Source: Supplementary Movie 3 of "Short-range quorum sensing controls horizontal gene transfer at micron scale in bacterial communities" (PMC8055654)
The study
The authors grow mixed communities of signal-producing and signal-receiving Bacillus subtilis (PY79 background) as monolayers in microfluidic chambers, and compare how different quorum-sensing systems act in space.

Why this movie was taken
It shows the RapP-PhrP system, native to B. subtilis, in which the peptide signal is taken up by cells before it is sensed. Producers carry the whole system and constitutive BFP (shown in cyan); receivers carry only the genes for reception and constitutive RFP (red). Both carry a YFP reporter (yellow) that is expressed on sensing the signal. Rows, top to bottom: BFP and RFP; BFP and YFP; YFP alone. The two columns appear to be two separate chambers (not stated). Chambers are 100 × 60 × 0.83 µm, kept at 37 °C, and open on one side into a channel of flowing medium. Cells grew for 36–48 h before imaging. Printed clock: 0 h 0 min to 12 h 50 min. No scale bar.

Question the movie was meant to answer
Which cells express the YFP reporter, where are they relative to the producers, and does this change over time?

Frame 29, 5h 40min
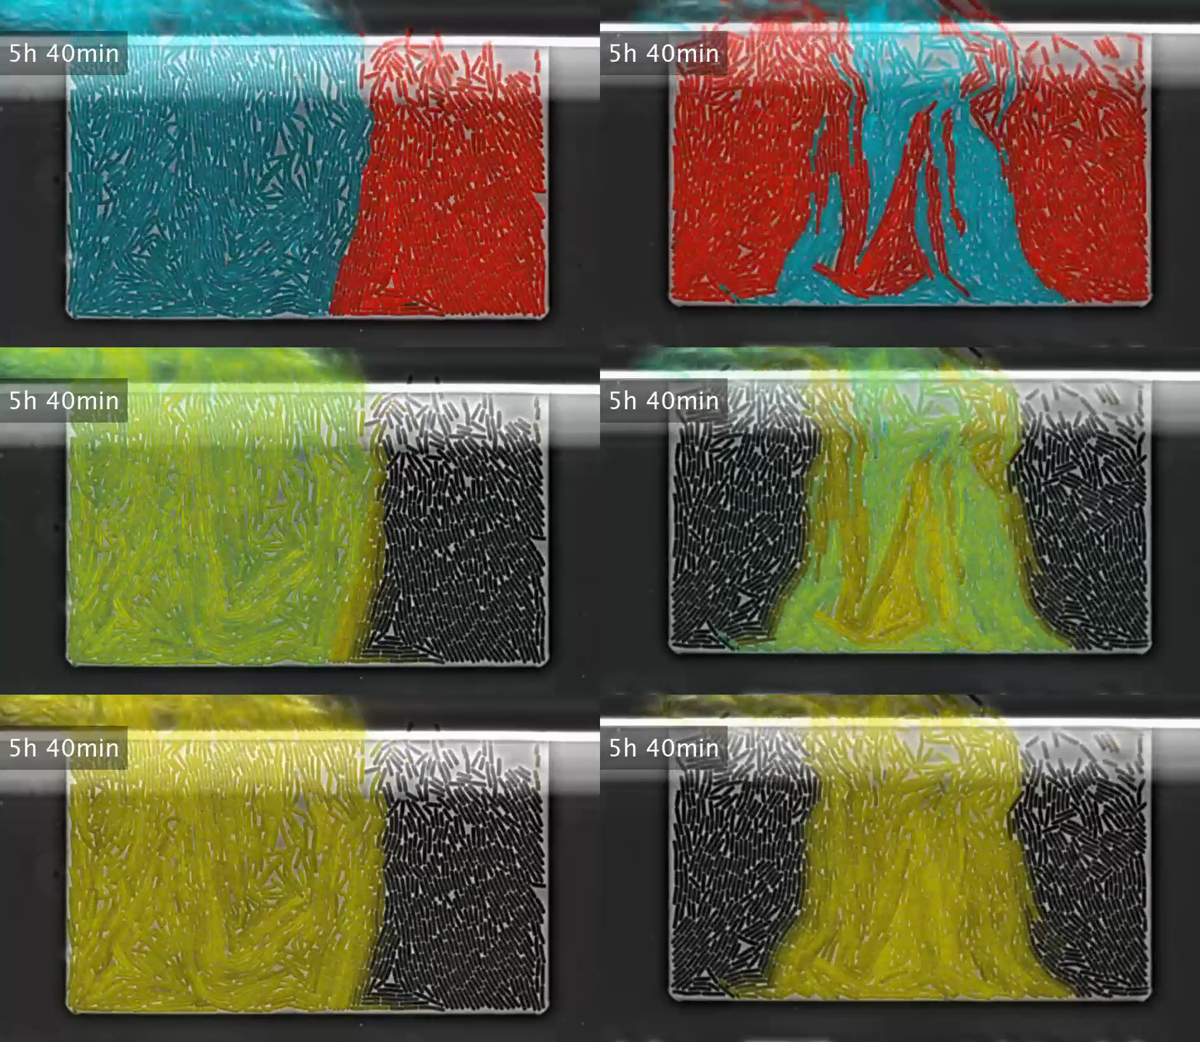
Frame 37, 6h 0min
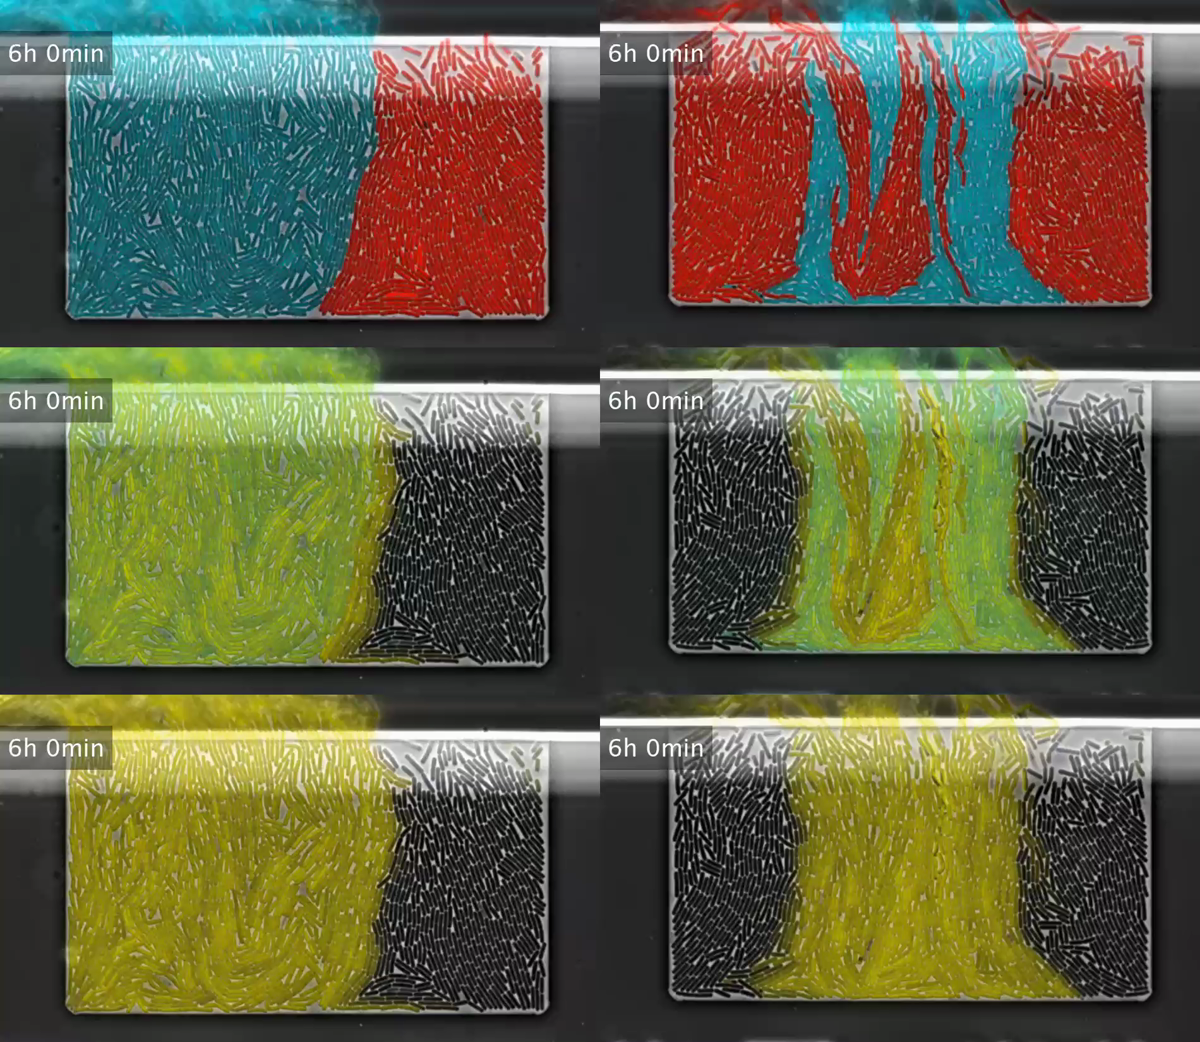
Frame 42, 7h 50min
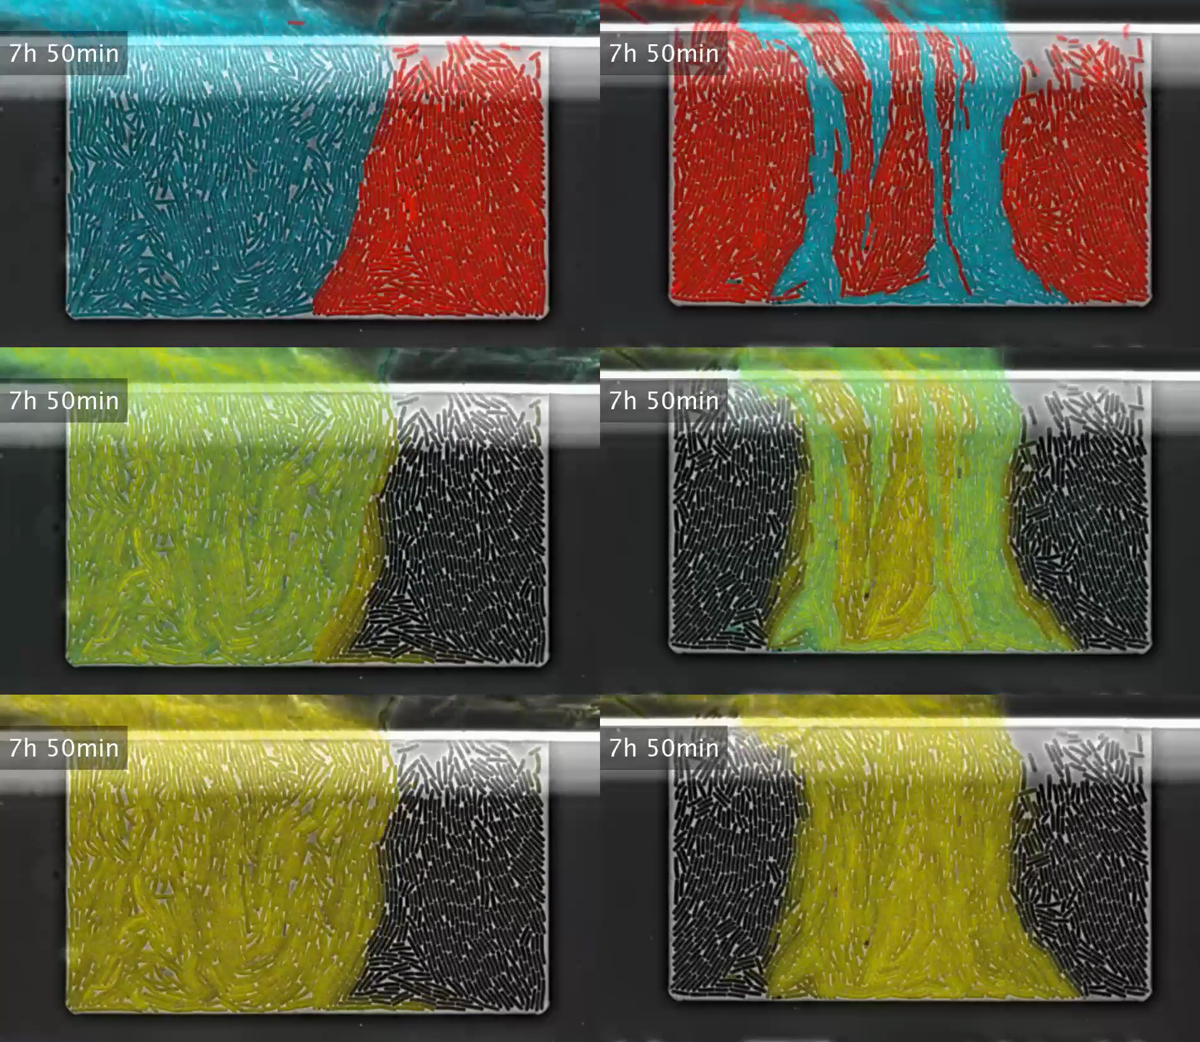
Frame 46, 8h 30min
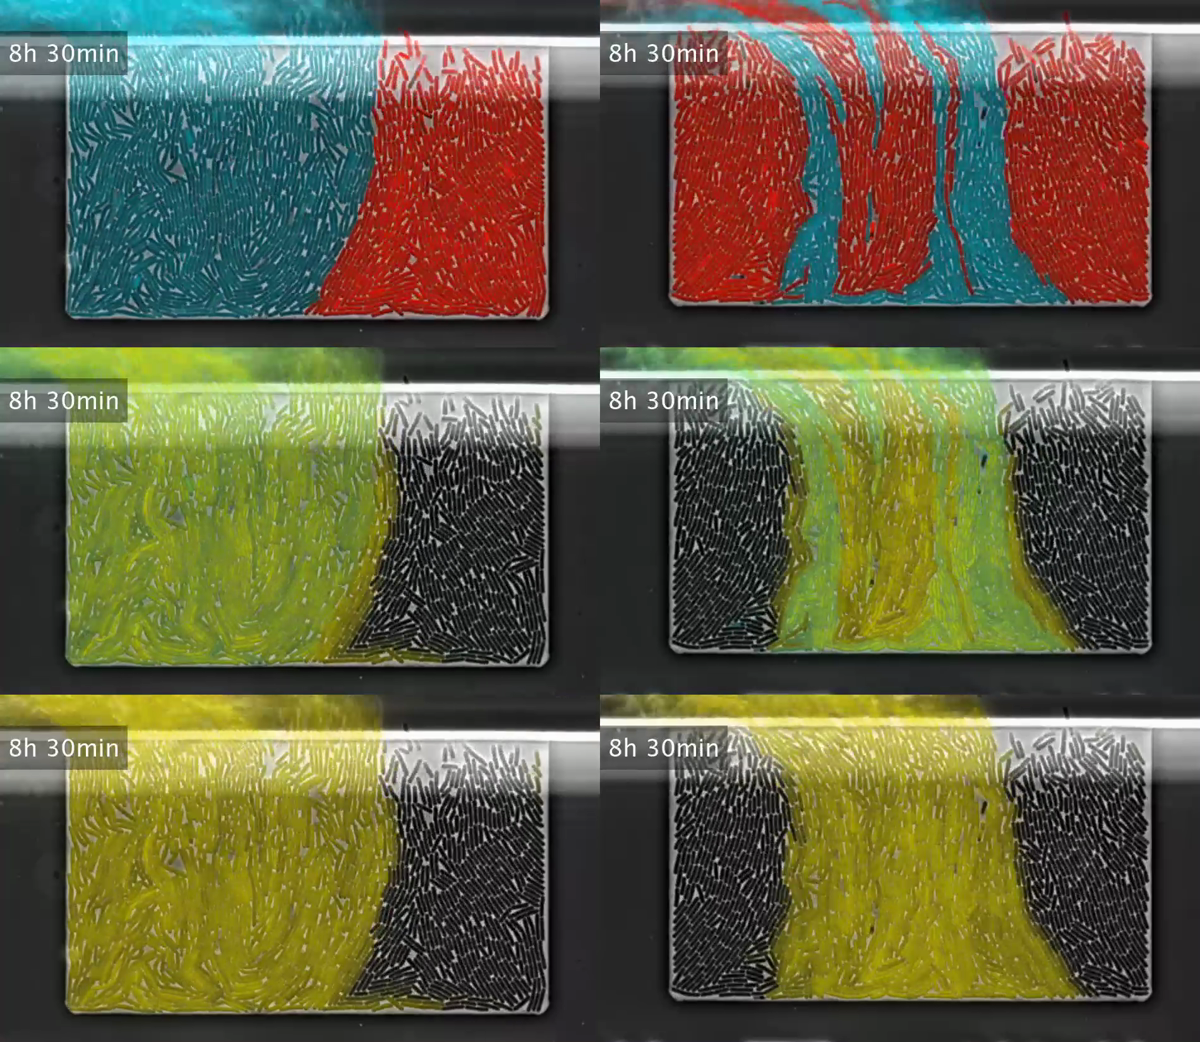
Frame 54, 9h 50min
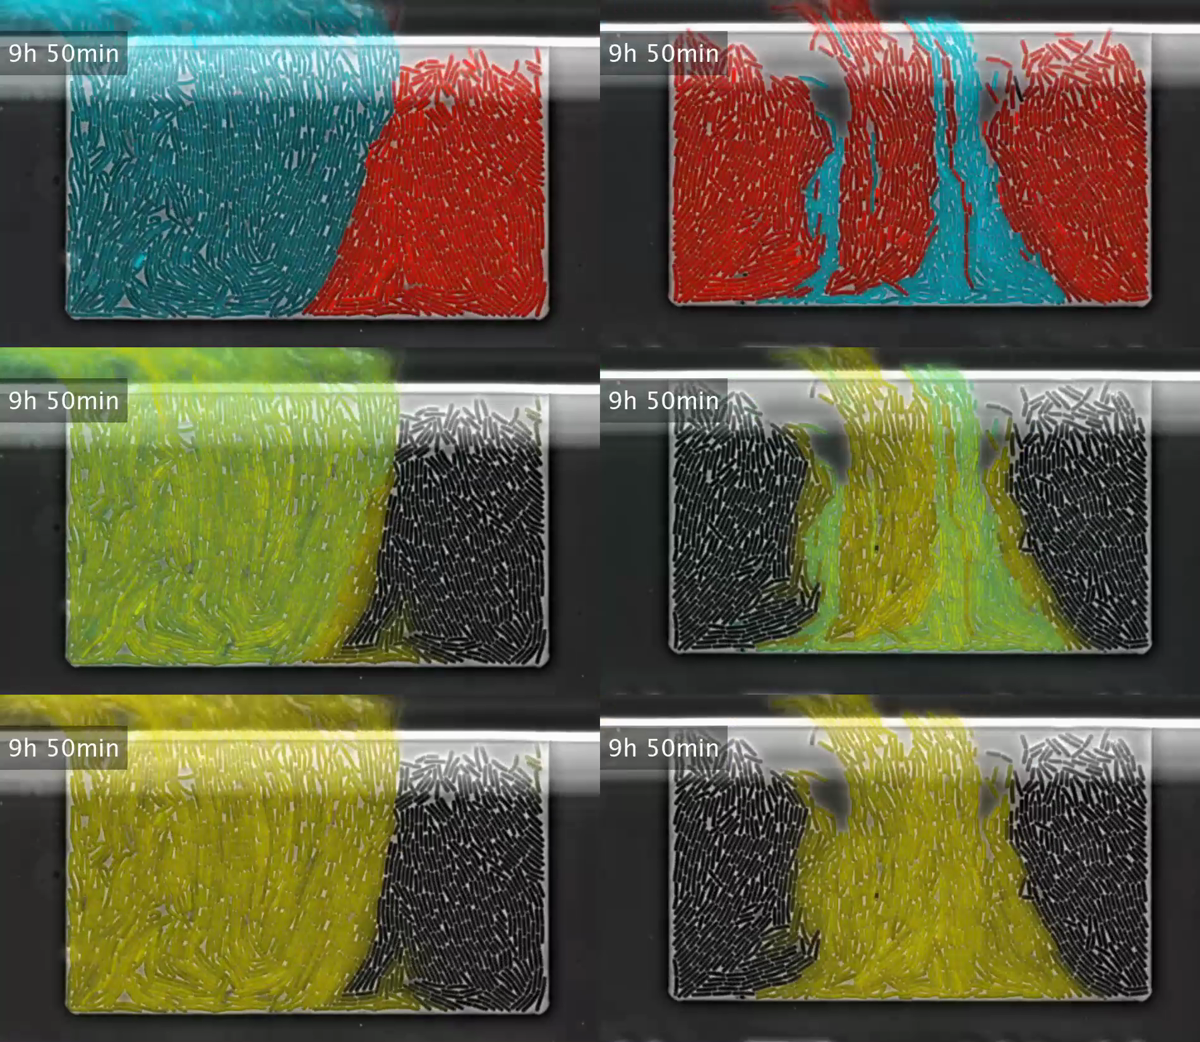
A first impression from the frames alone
A responding receiver lineage persists and grows beyond non-responding receivers that lie closer to the producers. Seen: a single file of YFP-positive receivers extends along the back wall from about frame 29. By frame 54 it forms a dim patch that lasts to frame 72, up to about 20-30 µm from the producers or back wall, with a wedge or file of dark receivers nearer the interface. The notes find no fading while the patch grows. Established: a peptide gradient from one border should reach the nearer cells first, and growth dilutes stable YFP. Inference: position alone does not set the response. The lineage may hold a lasting on-state, carry a variant (for example weakened RapP), or sit in a corner that retains PhrP. Bright cells arriving along the wall could also top it up. Heritable memory in the Rap-Phr response would be the most novel reading, but the movie cannot establish it.

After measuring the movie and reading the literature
Signal-responding bacteria persist along the back wall
In one chamber, receiver bacteria lying along the closed back wall kept a quorum-sensing reporter on for hours at two to three times the usual signalling distance, above which some cells nearer the producers stayed dark for about three hours.

In this chamber PhrP producers fill the left and receivers the right, and the response normally ends within a few microns of the interface. The first reader saw responding receivers beyond dark ones. That is real, at 1 of the movie's 3 interfaces. From about frame 21-27 receivers lying flat along the closed back wall light up; by frames 58-72 those 8-12 µm from producers read 67-81 against about 100 in producers, while bulk receivers at such distances read 2 or less until frame 60. A dim patch grows from the file, and a few microns above the wall YFP falls and rises again with distance in 24 of 72 frames, 48-71. These cells carry no BFP.

Two parts of the description change. The file is not cut off: its bottom row runs unbroken from the lit band. The dark wedge lies above it and has filled by frame 72.

Cause is untested: the peptide is not imaged and no lineage was followed cell by cell. What the pixels do allow is a test of carry-over. Wall cells kept their YFP within 0.30 per hour in 7 of 7 one-hour windows while growing at about 0.5-0.6; patch cells traced back four hours held steady; inflow is far below outflow; early wall flow even ran toward the producers. The flow method passes a synthetic test under a static wall. So YFP was probably still being made there, though production fell below growth in frames 61-71.

Whether place or inheritance keeps it on is open. I first measured that cells dim after leaving the wall; with separate windows that rests on one window of likely tracking failure, so I withdraw it. The fading tip and ancestors that were dark at 8-9 µm early on argue mildly against a variant or memory. A local condition at the wall is my best reading, but this wall was dark in frames 1-20, the right chamber lacks the effect, and no excess of gaps was found.

Three movies of other systems lack it. Fig. 2d, apparently another RapP-PhrP chamber, shows lit receivers along the back wall and a few points above the fit at 12-16 µm, uncommented in the passages read. Suppl. Figs. 10 and 11 do not address walls; the steep dose-response could turn small signal differences into on and off. Slow, lineage-correlated quorum loss is known in P. aeruginosa. This is a modest exception to a range set by distance alone, not evidence of memory.

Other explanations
(1) Carry-over of stable YFP or influx of bright cells alone: about 20%. For: file continuous with the band; tip fades near the dilution rate; late production is below growth. Against: budget, 4 h traces, 7 of 7 windows. It survives if real cell motion differs from the flow field (wall-row match correlation only 0.65; real texture changes more than the synthetic test).
(2) Receiver variant with weakened RapP or an altered reporter: about 15%. For: sharp lit-dark border, intermediate level, one chamber only, off-wall patch cells that lost only 0-0.3 per h in 5 of 7 windows. Against: tip fades; level along the wall is graded beyond 18 µm; a similar extension in Fig. 2d would need a second variant.
(3) Lasting or heritable on-state (hysteresis): about 12%. For: on and off cells at equal distance; producers at the wall retreated about 6 µm while receivers stayed lit; slow off-wall loss. Against: tip fades; back-traced ancestors lay 8-9 µm away and were nearly dark (3-8) in frames 1-17, so no past beside producers is shown, though traces that long are weak. The dose-response has Hill coefficient 2.26 (Suppl. Fig. 11): steep, but no test of hysteresis.
(4) Optical or rendering artefact: under 5%; whole cells are lit beside dark ones over 40 frames.
(5) Hidden producers: under 5%; no cyan.

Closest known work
PMC8055654 (source, opened): same system, shows a wall extension in Fig. 2d uncommented, treats distance only. Left as new: the time course, the dark wedge, and persistence for hours against dilution, in one chamber.
PMC11246452 (opened): nearest paper outside the source. P. aeruginosa LasR response in a mother machine persists for hours after signal withdrawal (5.6 h lag at 1 µM), heterogeneity correlates with lineage. Same: slow loss, lineage correlation. Differs: signal imposed and removed, other system, no spatial gradient.
Not opened (abstract only): PMC7228966 (spacing maps to gene expression), PMC5754360 (B. subtilis spore memory), PMC6123732 (single rapP change alters regulation).
No report of a wall-extended Rap-Phr response in searches 28-30, 34-37, which cover titles and abstracts only.

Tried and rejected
Detached island: rejected. Hidden producers: none. Extra void space by the wall: not found. General wall effect: PlcR and ComQXP show equal or lower YFP at the wall; RapI-PhrI receivers are slightly more inhibited there, but an optical edge drop gives the same sign. Claim that cells dim at the dilution rate once off the wall (-0.41±0.18, -0.40±0.23 per h): withdrawn, because without the frame-66 window the losses are +0.10 to -0.31. Near-interface dark cells could not be back-traced (0-5 points). Ancestors beside producers: never within 4 µm over 24 frames, weak beyond that. Flow divergence is too low near the interface (0.05-0.25 per h against 0.65-0.74 far away), so production there was not used.

